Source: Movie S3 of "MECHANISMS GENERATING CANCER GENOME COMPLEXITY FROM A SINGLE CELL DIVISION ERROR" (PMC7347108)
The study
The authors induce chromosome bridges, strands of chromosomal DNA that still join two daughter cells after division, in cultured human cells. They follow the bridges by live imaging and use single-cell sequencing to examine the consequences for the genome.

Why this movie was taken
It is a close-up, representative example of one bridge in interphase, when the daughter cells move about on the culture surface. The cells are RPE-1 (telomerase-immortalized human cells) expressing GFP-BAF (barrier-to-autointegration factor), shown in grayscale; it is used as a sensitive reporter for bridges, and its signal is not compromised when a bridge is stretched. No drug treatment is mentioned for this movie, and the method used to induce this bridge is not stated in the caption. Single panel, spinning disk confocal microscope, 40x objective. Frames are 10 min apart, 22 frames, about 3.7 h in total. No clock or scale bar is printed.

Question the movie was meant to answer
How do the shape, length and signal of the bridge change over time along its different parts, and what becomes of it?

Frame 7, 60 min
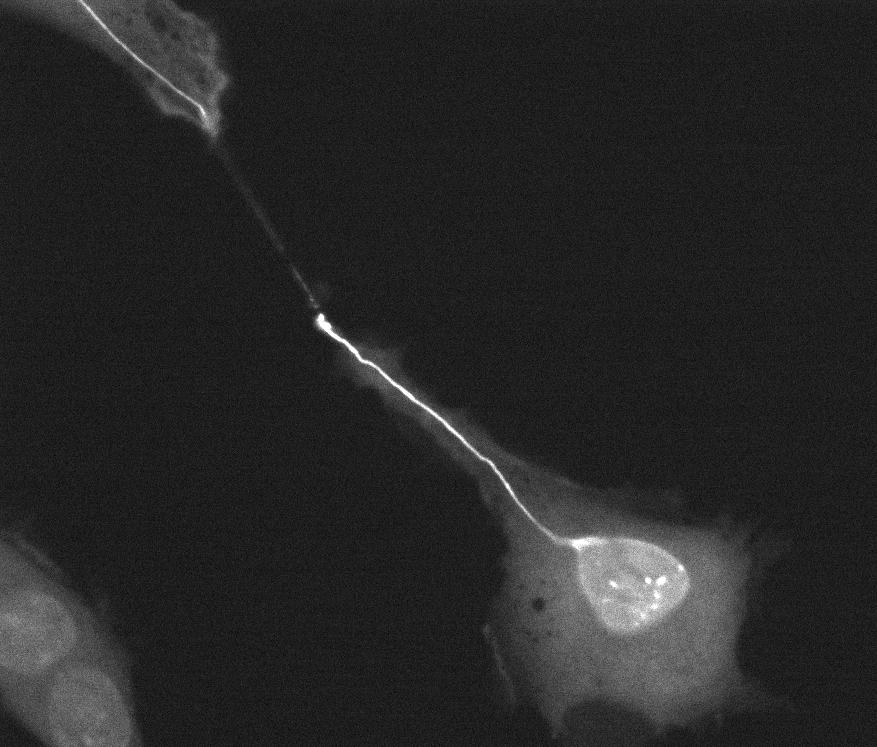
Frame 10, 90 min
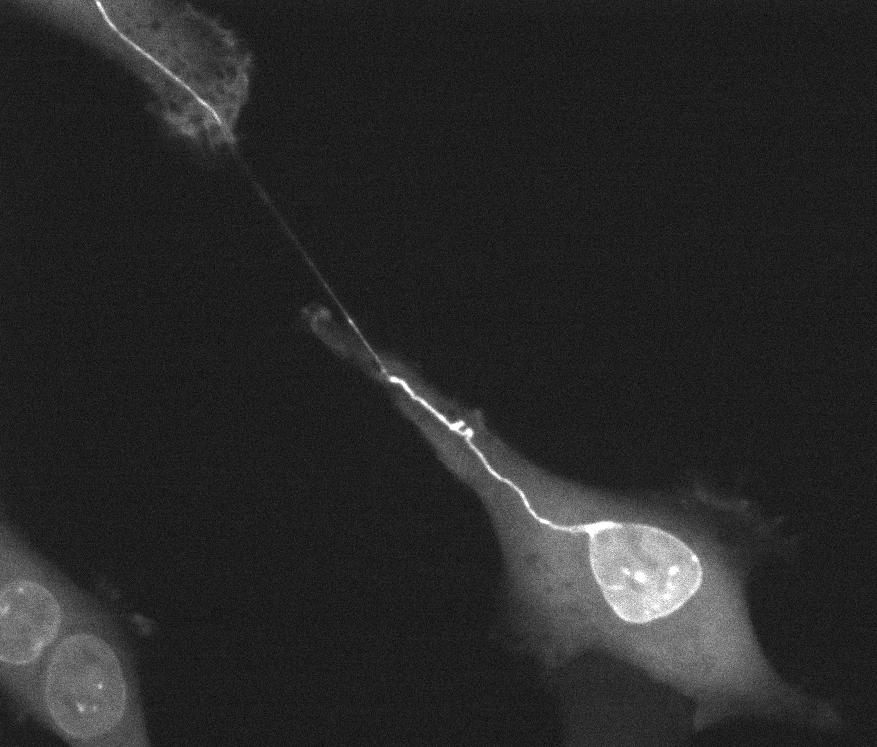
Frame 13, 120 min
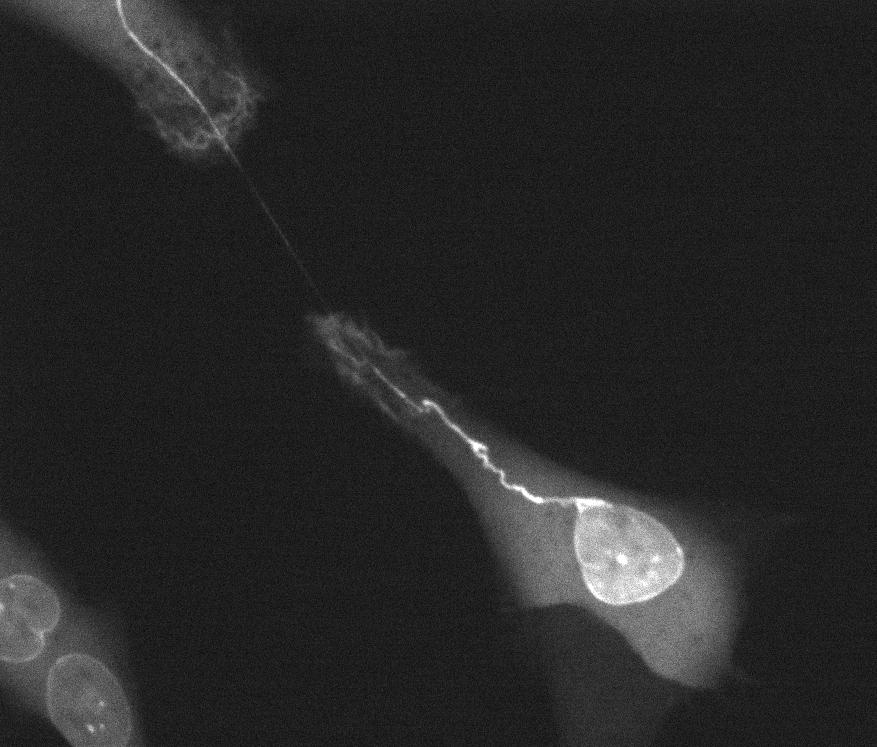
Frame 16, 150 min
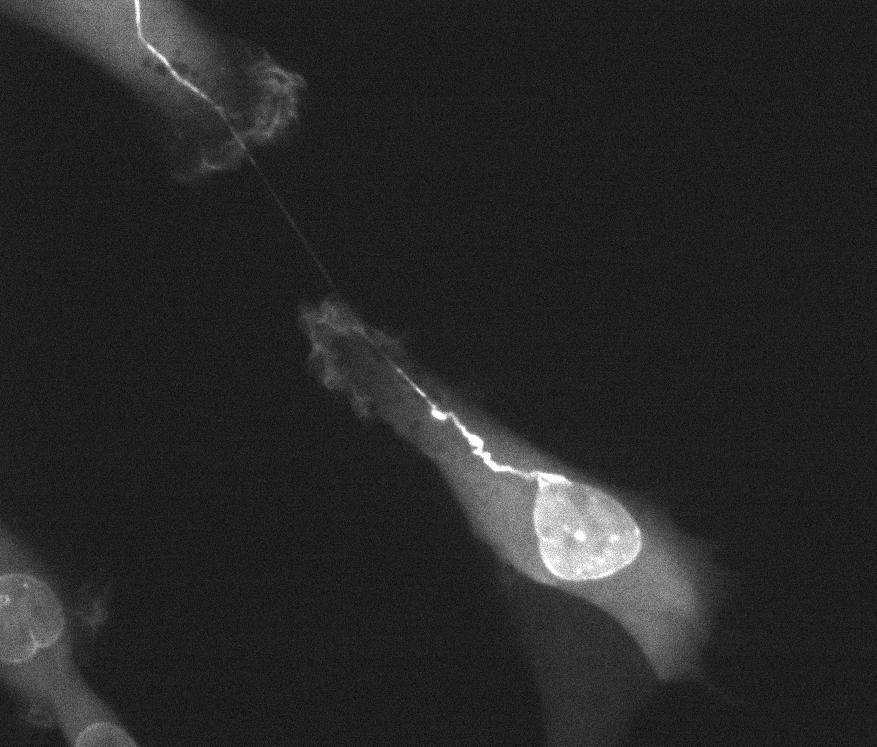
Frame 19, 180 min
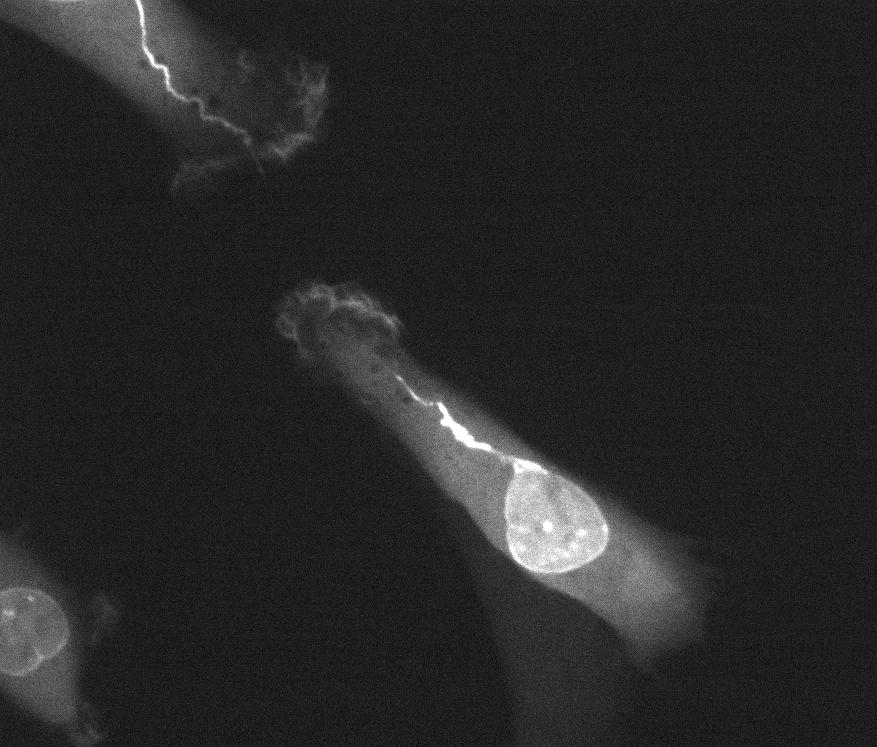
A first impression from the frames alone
The bridge middle loses more BAF than its lengthening explains. My notes put the faint segment's lengthening at roughly 60% from 60 to 150 min. Its in-focus BAF signal falls to less than half of the 80 min value by 100 min, to about a quarter by 150 min, and halves again between 160 and 170 min. If a fixed amount of BAF were simply spread over more length, 60% lengthening would leave about 60% of the signal, and part of that lengthening came before 80 min. The nuclear BAF does not fade in parallel, so bleaching alone is unlikely. Material or binding therefore seems to leave this segment. My guesses are that several parallel DNA strands part one after another, that stretched DNA sheds BAF, or that chromatin passes across the boundary into the near clump. The first would mean the final break ends a series of earlier partial breaks, so one bridge could give several DNA ends at different times.

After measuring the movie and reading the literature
Stretched DNA bridge dims more than lengthening predicts
In one DNA bridge between two daughter cells, the exposed middle lost about three quarters of its marker signal per unit length in the 80 minutes before it snapped, more than its measured lengthening predicts, but whether DNA, marker protein or only its position changed could not be tested.

What could not be tested comes first. The file gives no z-sums, no DNA label and no mark inside the dim part, so the cause of the dimming is open. Everything below concerns one bridge.

The dimming itself is real. I traced the bridge, subtracted local background and used cross-section width to judge focus. In sharp frames BAF per length falls from 199±9 at 80 min to 86±7 at 100 min and about 48 at 150-160 min. It halves again to about 22 at 170 min, and no thread is detected at 180 min. Blur explains part of the dips at 110 and 140 min but not the main falls. Nuclei do not fade in parallel.

It also exceeds lengthening. The segment grows about 1.3-fold by 100 min and 1.6-fold by 150-160 min; allowing for a near end that hardly stretches, about 1.5 and 1.9-fold. The middle is still 1.5-2 times too dim. The spot pattern behind this fits 5 of 7 usable frames; 150 min does not match and 90 min shows one spot.

Whether material leaves is unclear. Sums between the bright ends stay at 0.78-1.09 of the 80 min value, yet ruffles inflate them. Stretching alone cannot be the whole answer: the exposed part of 80 min, thinned fourfold, would need about 680 px where 353 exist. Chromatin must have passed to the ends inside the cells, or BAF came off. My earlier point that the segment lengthened before 80 min without thinning is weak, because its edges jump and brightness steps up at 80 min.

Other movies help little. None of five shows the full pattern. S1 shows local dimming just before its break. S4 stays flat until perhaps its last frame, which counts against a general rule, though it lengthens only 9%. The latrunculin bridge in S5 is steady. S2 and S6 cannot test it.

I favour uneven stretching with exchange at the ends (about 45%), then BAF or nucleosome shedding (30%). Strands parting one by one is possible (10%): the levels look step-like, but no free end is seen in the taut part and the 90 min hook resembles later folds.

Fig. 1D shows this movie and describes progressive stretching; the text says BAF signal is not compromised by stretching. I found no BAF-per-length measurement, but the Fig. S5 image page, other supplementary figures and refs 28 and 74 remain unopened. What is left as new is a number for one bridge, a caution about reading BAF brightness as strain.

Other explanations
(1) BAF or nucleosome shedding under tension as the main cause, about 30%. For: 1.5-2 fold shortfall; the space argument; histone ejection is accepted in the paper. Against: the paper states GFP-BAF signal is not compromised by stretching; no clear fall in the end-to-end sum, itself a weak test.
(2) Stepwise parting of parallel strands, about 10%. For: in-focus levels look step-like (199, 86, about 45-50 held 120-160 min, 22, none). Against: no free end seen in the taut part at 80-100 min; the 90 min hook sits where a bump was at 80 min and resembles later slack folds (by eye); S4 flat; steps cannot be told from fast gradual change at 10 min.
(3) Focus alone, about 5%. For: clear focus changes at 60-70, 90, 110, 140 min. Against: the falls hold in sharp frames.
(4) Bleaching, about 3%. Against: nuclei and in-cell bridge do not fade, the middle is flat 120-160 min, S5 is stable (different microscope settings, so a weak control). A thin bridge may bleach faster than a nucleus.
(5) At 170 min the DNA is already broken and a membrane thread with diffuse GFP-BAF remains: not excluded, last level only.

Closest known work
PMC7347108 (source; passages and Fig. 1 opened) is nearest: same movie, uneven stretching, histone ejection cited. It does not measure BAF in what I read and treats it as uncompromised by stretch. Left as new: a number for the dimming of BAF per length in 1 bridge, and that it exceeds measured lengthening.
PMC13258145 (passages opened): GFP-BAF is recruited to chromatin bridges and proposed to stabilise them; cites in vitro work that it raises DNA resistance to pulling. No BAF time course on a stretching bridge in those passages.
PMC9700735 (abstract opening only): PICH remodels nucleosomes under tension in vitro.
PMC12528419 (abstract opening only): LINC-dependent tension on nuclei joined by bridges in cytokinesis.
Refs 28 and 74 on histone ejection were not opened and may hold closer results.

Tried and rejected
Tip detection by threshold slid along the clump at 120-140 min; those totals dropped. 60 or 70 min as baseline: blurred. Mass balance with the bright slack part: saturated pixels. The 110 and 140 min dips as losses: partly focus. End-to-end sums as proof of conservation: rejected, ruffles inflate them. The pre-80 min 'lengthening without thinning' as firm support: withdrawn to weak, edges jump. S1 and S5 have inverted displays with unknown scaling, so trends only. S4 frame 8 trace failed because the bridge had gone; the first S5 point (frame 9) was off the bridge.

